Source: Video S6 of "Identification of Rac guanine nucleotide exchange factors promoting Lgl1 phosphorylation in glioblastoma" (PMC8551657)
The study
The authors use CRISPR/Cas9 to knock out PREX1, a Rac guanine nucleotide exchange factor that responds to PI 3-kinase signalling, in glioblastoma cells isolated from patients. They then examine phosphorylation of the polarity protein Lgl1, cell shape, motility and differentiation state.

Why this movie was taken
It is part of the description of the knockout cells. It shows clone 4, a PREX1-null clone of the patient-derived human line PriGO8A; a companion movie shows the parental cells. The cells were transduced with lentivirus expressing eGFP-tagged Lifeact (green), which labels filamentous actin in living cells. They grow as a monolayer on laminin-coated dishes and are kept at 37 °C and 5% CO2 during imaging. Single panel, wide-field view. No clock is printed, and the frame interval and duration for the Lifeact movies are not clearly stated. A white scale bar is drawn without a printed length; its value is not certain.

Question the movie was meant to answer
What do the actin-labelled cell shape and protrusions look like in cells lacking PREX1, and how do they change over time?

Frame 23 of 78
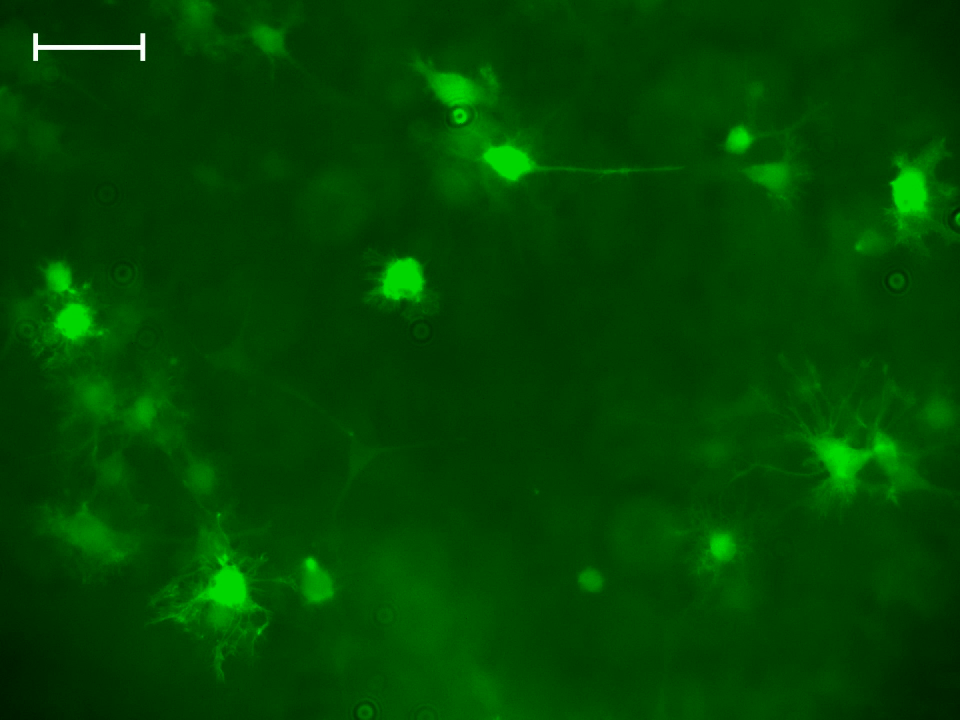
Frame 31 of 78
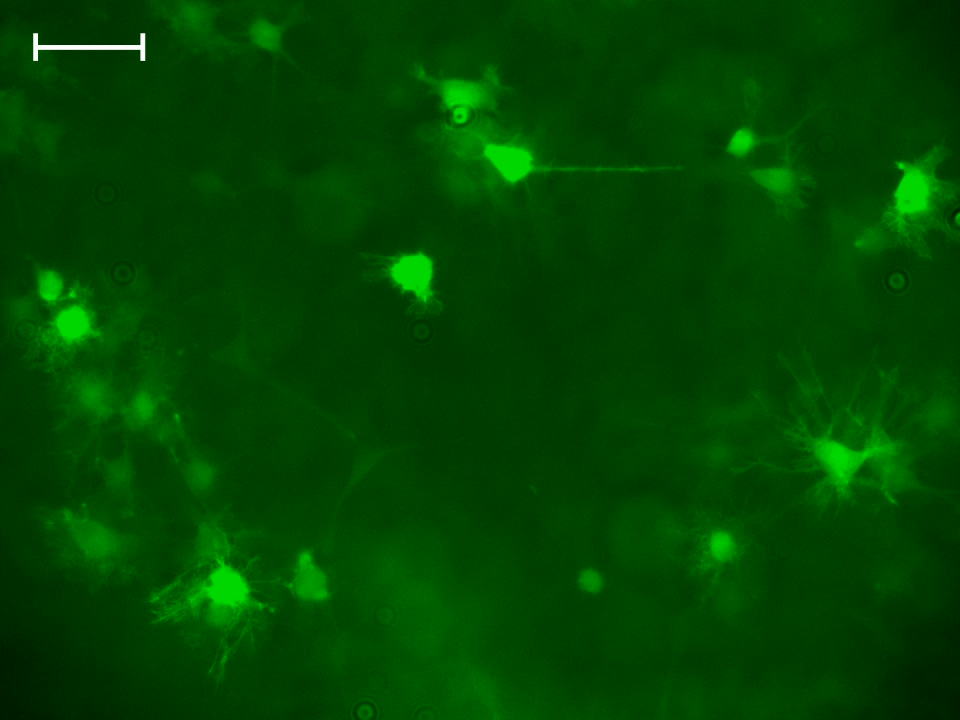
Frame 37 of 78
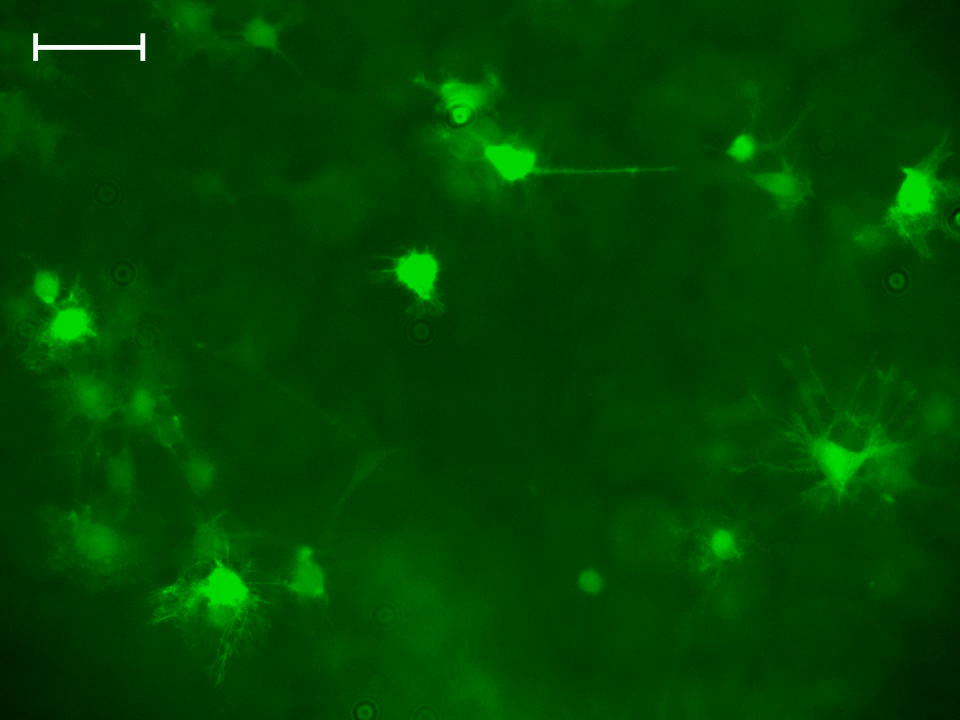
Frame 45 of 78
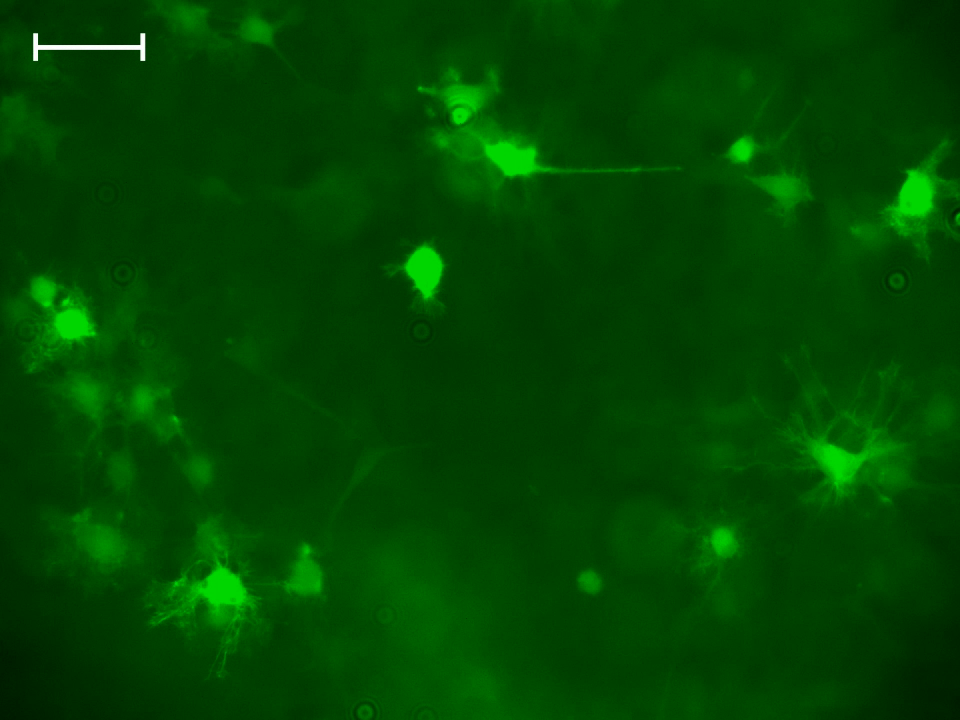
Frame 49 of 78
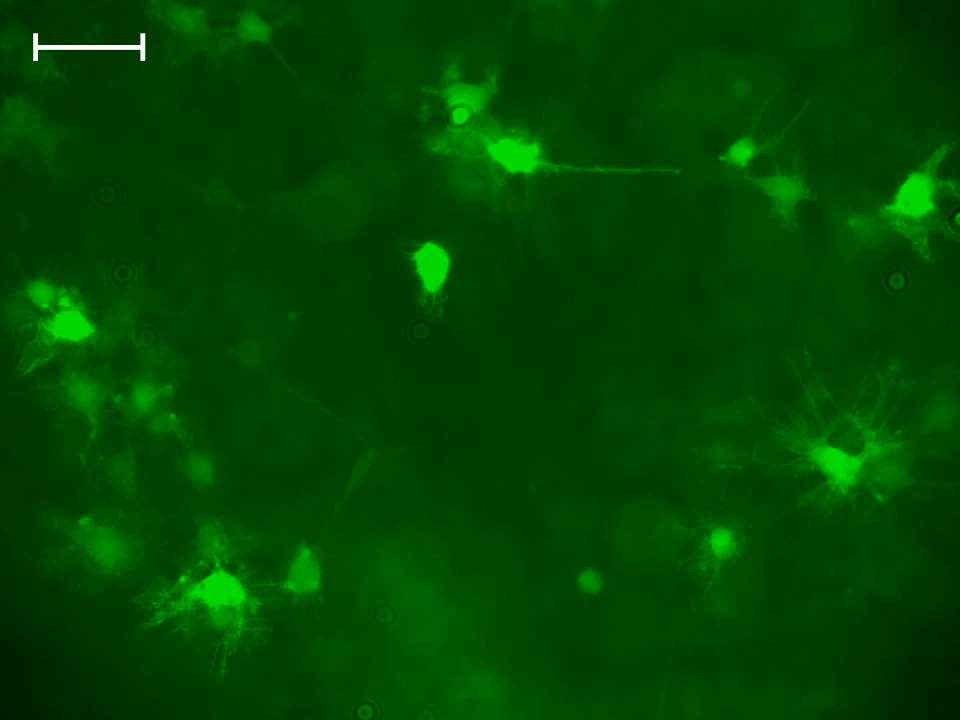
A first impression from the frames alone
A small isolated Lifeact-positive dot crosses the open space faster than any cell body. Frames: a compact bright dot lies near the cluster at about 20-24. It shifts a little by 31-37, sits beside the faint upper-left cell at 44-46, and then stands alone in open space at 49-51, 55-57, 61 and 67-70. Each new recorded image places it farther along a nearly consistent direction, and it ends close to the central cell. Total travel is roughly two scale bars, whereas the central cell moves about 0.4. No cell body or process is visible around it, and the notes do not mention it. Inference: it could be a motile actin-containing cell fragment, a large vesicle, the actin-rich tip of a process too dim to see, or debris drifting in the medium. Repeated steps in nearly one direction, with uneven step length, fit crawling or guided movement somewhat better than random diffusion, but slow convection is not excluded. Linking the dot between images is itself an inference, because the images are widely spaced.

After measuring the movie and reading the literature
Bright dot crosses gap toward a cell
In one movie of brain tumour cells lacking PREX1, one small bright dot travels about 250 micrometres in a nearly straight line from a cell cluster to beside another cell; it may be a bead on, or the tip of, a cell thread too thin to see, but no thread was detected.

PREX1-null glioblastoma cells put out long thin processes. In this one field, one compact Lifeact-positive dot leaves the left-hand cluster, crosses about 250 um of mostly open space and arrives beside a process of the central cell.

The dot is real. The file has 13 distinct images, each shown six times. The spot is found in 13 of 13 with steady width and no progressive fading; an automatic linker recovers the full track, whereas permuted image orders give at most 10 points. Straightness is 0.977, matched by none of a million random-direction walks. Steps are 5-14 um in the cluster, 61 um after leaving and 21 um at the end; the central cell moves at most 7 um per image. In the last image the dot is still separate, so uptake or fusion is not shown.

What carries it is untested. The reading I favour, at about 50%, is a bead on, or tip of, a thread too thin to see. The main evidence against comes first: a thread was found in 0 of 12 segments. The test detects visible faint processes, and 91% of injected threads at 7% of the dot's brightness, but only 30% at 3%. So a thick process is excluded and a very thin thread is not.

In favour, the dot's axis (26 deg) agrees with the central cell's migration axis (27 deg), and 8 of 12 steps point within 20 deg of that cell, although a straight path ending there partly forces this. The same clone in phase contrast shows one hardly visible thread whose two beads shift along together by 11-15 px in 4 of 5 intervals, and one long process tip that pulls back by about 48 px in one interval (by eye).

Drift remains a serious rival at about 20%. Other spots in the field do not share the motion (4 of 93 short links), which excludes stage drift, but not a local current; the phase movie contains one loose piece of debris that does shift, much faster. A free moving fragment (12%) and a dark carrier cell (10%) also remain.

The same event was seen in 0 of 3 other movies, so nothing follows about PREX1. The paper describes dynamic thin extensions but, in the passages and Fig. 4 that I read, not this dot. Directed puncta on nanotubes are known (PMC5591308). This is at most a new case of a known kind. Speed per minute is unknown because the Lifeact interval was not found.

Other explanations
1. Debris or floating particle carried by the medium (about 20%). For: one channel only, autofluorescence not excluded; S2 contains a loose dark piece of debris that shifts by roughly 300 px between two images (by eye), so drift occurs in this chamber. Local flow cannot be tested, because only one free mover exists and attached spots do not report flow. Against: in focus and equally bright in 13 of 13 images; that S2 debris moves far faster; whole-field or stage drift excluded: other spots shift -2.5 to +2.0 px per image along the dot's axis while the dot moves 21-68 px, and only 4 of 93 short links are 5 px or more in its direction (links over 12 px not counted). Two bright spots in S5 hardly move.
2. Free crawling Lifeact-positive fragment or large vesicle (about 12%). For: no connection detected in 12 segments; directed, uneven steps. Against: round, no protrusion seen.
3. Label carried by an unlabelled or dim cell (about 10%). For: fastest plotted PriGO8A/clone 4 cells reach about 5 um/min, enough if intervals are near 10 min. Against: no halo (below 0.4 grey levels beyond 12 px), but an unlabelled cell would give none.
4. Chance linking (<2% for the open-space part): checks. Remaining share: none of these.

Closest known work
Nearest, PMC5591308 (opened): GFP-tagged membrane constituents move along nanotubes between breast cancer cells, unidirectional, not a random walk, mean 2.7 um/min. Same: directed puncta between cells. Differs: tube visible, membrane label, other tumour.
PMC9950420 (opened): puncta move along retraction fibres and coalesce; membrane dye.
PMC10826056 (opened): U87MG and LN229 glioblastoma cells form retraction fibres and migrasomes; long bead travel not in the passages read.
PMC8275823 (opened): large vesicles move along neurites at 0.011-0.412 um/s; some contain actin and move by themselves. Closest to the free-vesicle reading.
PMC8282675, PMC13578765, PMC7226329 (not opened, listed): tunnelling nanotubes in glioblastoma and a review.
Left as new: only one example, about 250 um long, in a PREX1-null patient line with Lifeact; no new principle.

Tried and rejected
Chance linking and random walk: rejected. Stage or whole-field drift: rejected; local flow of medium: not testable. Halo of a carrier cell: none, weak test. Thread in S6: 0 of 12 segments, power measured by injection. Phase-movie search for mobile dots: too noisy to count. Linker chains of 4-8 points in S5 and S6 run through cell processes and were not taken as repeats. My earlier wording that the dot ends on the cell's process was wrong: it ends beside it, still separate.

